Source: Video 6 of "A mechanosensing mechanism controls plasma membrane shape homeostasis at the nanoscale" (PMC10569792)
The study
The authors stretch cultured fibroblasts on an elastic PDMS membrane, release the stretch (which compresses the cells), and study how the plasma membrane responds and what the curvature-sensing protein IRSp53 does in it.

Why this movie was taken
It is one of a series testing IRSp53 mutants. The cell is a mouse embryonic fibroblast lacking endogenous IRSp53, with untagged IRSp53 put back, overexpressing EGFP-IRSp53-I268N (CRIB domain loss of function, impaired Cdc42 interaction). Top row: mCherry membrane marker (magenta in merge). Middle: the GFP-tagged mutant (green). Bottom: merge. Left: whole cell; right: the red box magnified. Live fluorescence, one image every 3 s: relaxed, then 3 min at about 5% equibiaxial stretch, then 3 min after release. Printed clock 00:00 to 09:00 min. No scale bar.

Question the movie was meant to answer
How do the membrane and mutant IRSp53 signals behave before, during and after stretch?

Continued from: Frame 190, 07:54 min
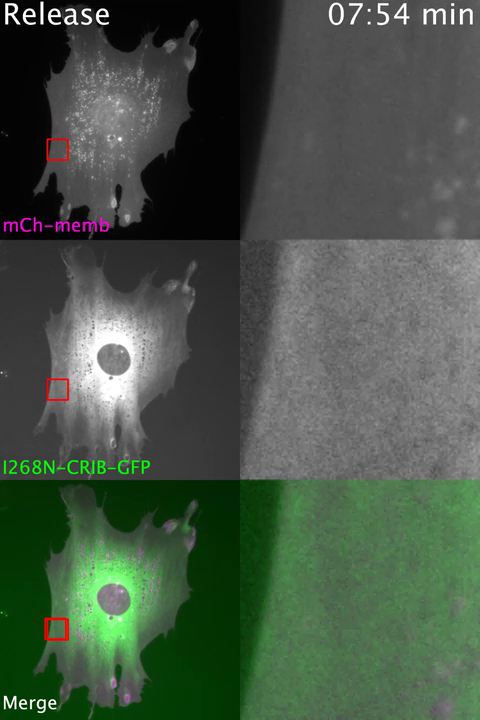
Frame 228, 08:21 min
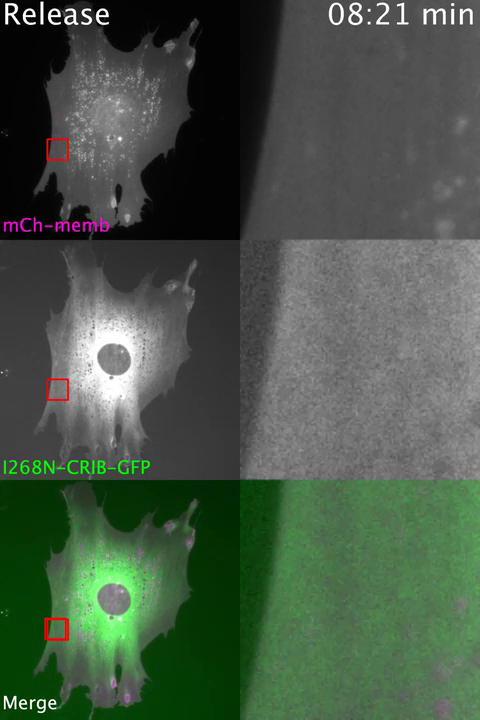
The fibroblast's plasma membrane holds its recovered state at the magnified margin, with no new buds and no further clear resorption over these 27 seconds. The weak traces at the large edge bud's former site and closer to the edge remain just above the sheet. Their persistence after the fast phase favours retained marker or small vesicles over membrane still actively flattening, but does not settle it.

The inner cluster keeps its general arrangement and becomes crisper, mainly through better focus. The lowest compartment still coincides with a small, round I268N-poor hole, which supports an endosome, since a cytosol-filled outward bud should leave no such gap.

I268N stays diffuse there, and the faint broad brightening inside the margin does not develop into puncta or edge enrichment.

At the distant corner, the crumpled lobe shrinks and the wedge on the edge condenses into a narrow, bright fold. Thin sheet keeps filling the gap between lobe and projection, so membrane is being extended as well as gathered. The cell is therefore probably still remodelling its edge through actin, which is not labelled here, even though the magnified margin is quiet.

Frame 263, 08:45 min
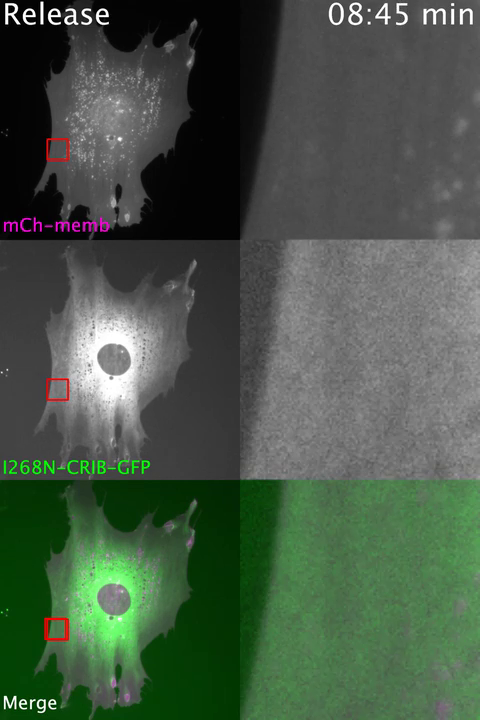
The fibroblast's plasma membrane remains settled nearly three minutes after release, while internal compartments and the distant ruffles keep moving. No buds form at the thin margin. The weak traces at the large edge bud's former site and closer to the edge fade a little further, but still within their earlier flicker, so final flattening cannot be told from bleaching or focus.

Beside the inner cluster, a bright membrane-marked compartment comes into view from deeper in the cell and starts to approach the uppermost one, while the others stay near their places. A bright body arriving well after fast resorption ended, with no new compression, fits an endosome rather than a leftover bud. The I268N-poor hole at the lowest spot flickers from image to image but keeps its average depth, so it still supports an endosome there.

I268N stays diffuse at the margin, without puncta or edge enrichment. The near-complete recovery therefore happened without lasting mutant accumulation on the buds, although untagged wild-type IRSp53 could have assisted. At the distant corner the narrow folds persist.

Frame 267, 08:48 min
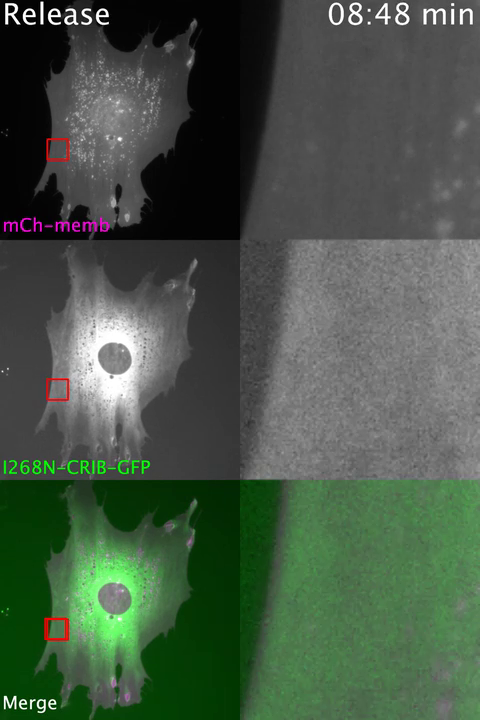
The fibroblast's plasma membrane stays in its recovered state, with no new buds and no measurable further flattening over these three seconds, while one internal compartment is on the move. The bright compartment that came in from deeper in the cell takes a clear step toward the uppermost member of the inner cluster, which itself holds still, so the gap between them narrows by about a third. Motion of one body past still neighbours fits transport of an endosome. The margin keeps its position in the membrane marker, and the weak traces at the large edge bud's former site and closer to the edge remain barely above the sheet.

I268N remains diffuse at the margin, without puncta. A mutant-poor rim reappears there, but the nucleus in the mutant image shifts the same way while the membrane image holds still, so this is again misalignment rather than mutant leaving the edge. The slightly brighter mutant band just inside the margin is broad, with no matching membrane structure, and probably reflects uneven cytoplasmic thickness or noise rather than recruitment to curved membrane.

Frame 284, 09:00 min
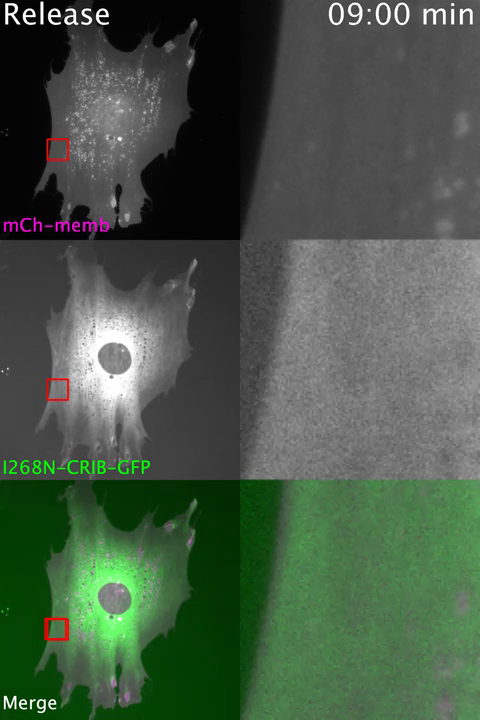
The fibroblast ends the recording with its thin margin recovered and its internal membranes still moving. The compartment that came from deeper in the cell keeps approaching the uppermost member of the inner cluster and, in the last image, lies against it as a brighter, two-lobed body. The margin and the weak traces near it stay in place, so the whole cell is not shifting. Such independent movement supports endosomes over leftover buds. The two have met, but both lobes remain visible, so fusion cannot be established.

The weak traces have not cleared three minutes after release, so I still cannot say whether they are retained marker, small vesicles or unflattened membrane.

I268N remains diffuse at the margin, and its persistent poor rim is still the misalignment. At the distant corner it still marks parts of the folded ruffles. Across the movie, buds formed on release and mostly flattened within about a minute, with a mutant spot at the largest that outlasted most of the bud's membrane signal but never grew. This fits a need for Cdc42 input in strong recruitment, but does not prove it, and untagged wild-type IRSp53 may have supported the recovery.

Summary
The fibroblast's membrane area must follow its substrate: stretch draws on membrane reserves, and release leaves a surplus to store and take back. From 00:00 to 02:00 the resting cell's thin margin was smooth, and the I268N mutant was diffuse and probably mostly cytosolic. From 03:00 the attached cell widened by 4 to 5% with the substrate, its membrane marker thinned by about 9%, and the margin stayed smooth. At 06:00, after release, it recoiled and bright membrane buds dotted its thin parts. Most buds lost a fifth to a third of their signal within three seconds; focus drift exaggerated the dimming around 06:15. One of the two largest collapsed by 06:36 and nearly all had gone by 07:03, without leaving their sites, as expected if membrane flows back into the sheet. Meanwhile, from about 06:18, lobes at both ends of the cell gained bright rims and folded into ruffle-like bodies that lasted to 09:00. In similar cells, resorption needs actin and ATP (PMC4490354). Actin is unlabelled here, and untagged wild-type IRSp53 may have helped.

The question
The movie answers this partly. The membrane behaviour is clear: smooth at rest (00:00) and under stretch (04:00), budded after release (06:00, still visible at 06:24), and nearly smooth by 07:03 to 07:51. At the magnified margin the mutant stays mostly diffuse. It has a clear soft spot at one of the largest buds that stays nearly as bright to about 06:27 while the bud's membrane signal falls by two-thirds, then fades as the bud collapses. It never grows. Cytosol filling the bud could explain this, but weak binding is not excluded. The mutant also brightens in the ruffles, in spots and loops near a corner from 06:00 and along folded rims by 07:03, where thickness and binding cannot be told apart. This fits impaired recruitment when Cdc42 input is weak. However, in the study's movie of GFP-tagged full-length IRSp53 only about a third of the buds in view carry a clear spot, so single cells with different expression do not separate the two proteins. Untagged IRSp53 prevents judging whether the mutant supports recovery.

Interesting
1. After release the cell folds its edge as well as flattening its buds: rims brighten at both ends from about 06:18, close into compact bodies by 06:36 at one end and about 07:30 at the other, and outlast the buds. They could be ruffles or macropinocytic cups providing another route for surplus membrane. I am sure of the folding but not of its identity or its link to compression; actin imaging, dextran uptake and unstretched controls would test this.

2. Several buds lie in a row just inside the magnified margin at 06:00. Cortex or adhesion patterns might set where membrane buckles; in similar cells such reservoirs form in spaces free of actin fibres and focal adhesions (PMC4490354). Confidence is low with so few buds; imaging actin and adhesions through repeated stretches would show whether sites align with them or recur.

3. Bud lifetime does not simply follow size. The two largest buds began alike, yet one collapsed between 06:30 and 06:36 while the other lasted past 06:40; a bud two-thirds as bright was nearly gone by 06:09, and a much fainter one lasted to about 06:30. Local cortex or actin may decide when each bud flattens. I am fairly sure of the order in these few buds; tracking many with an actin marker would test it.

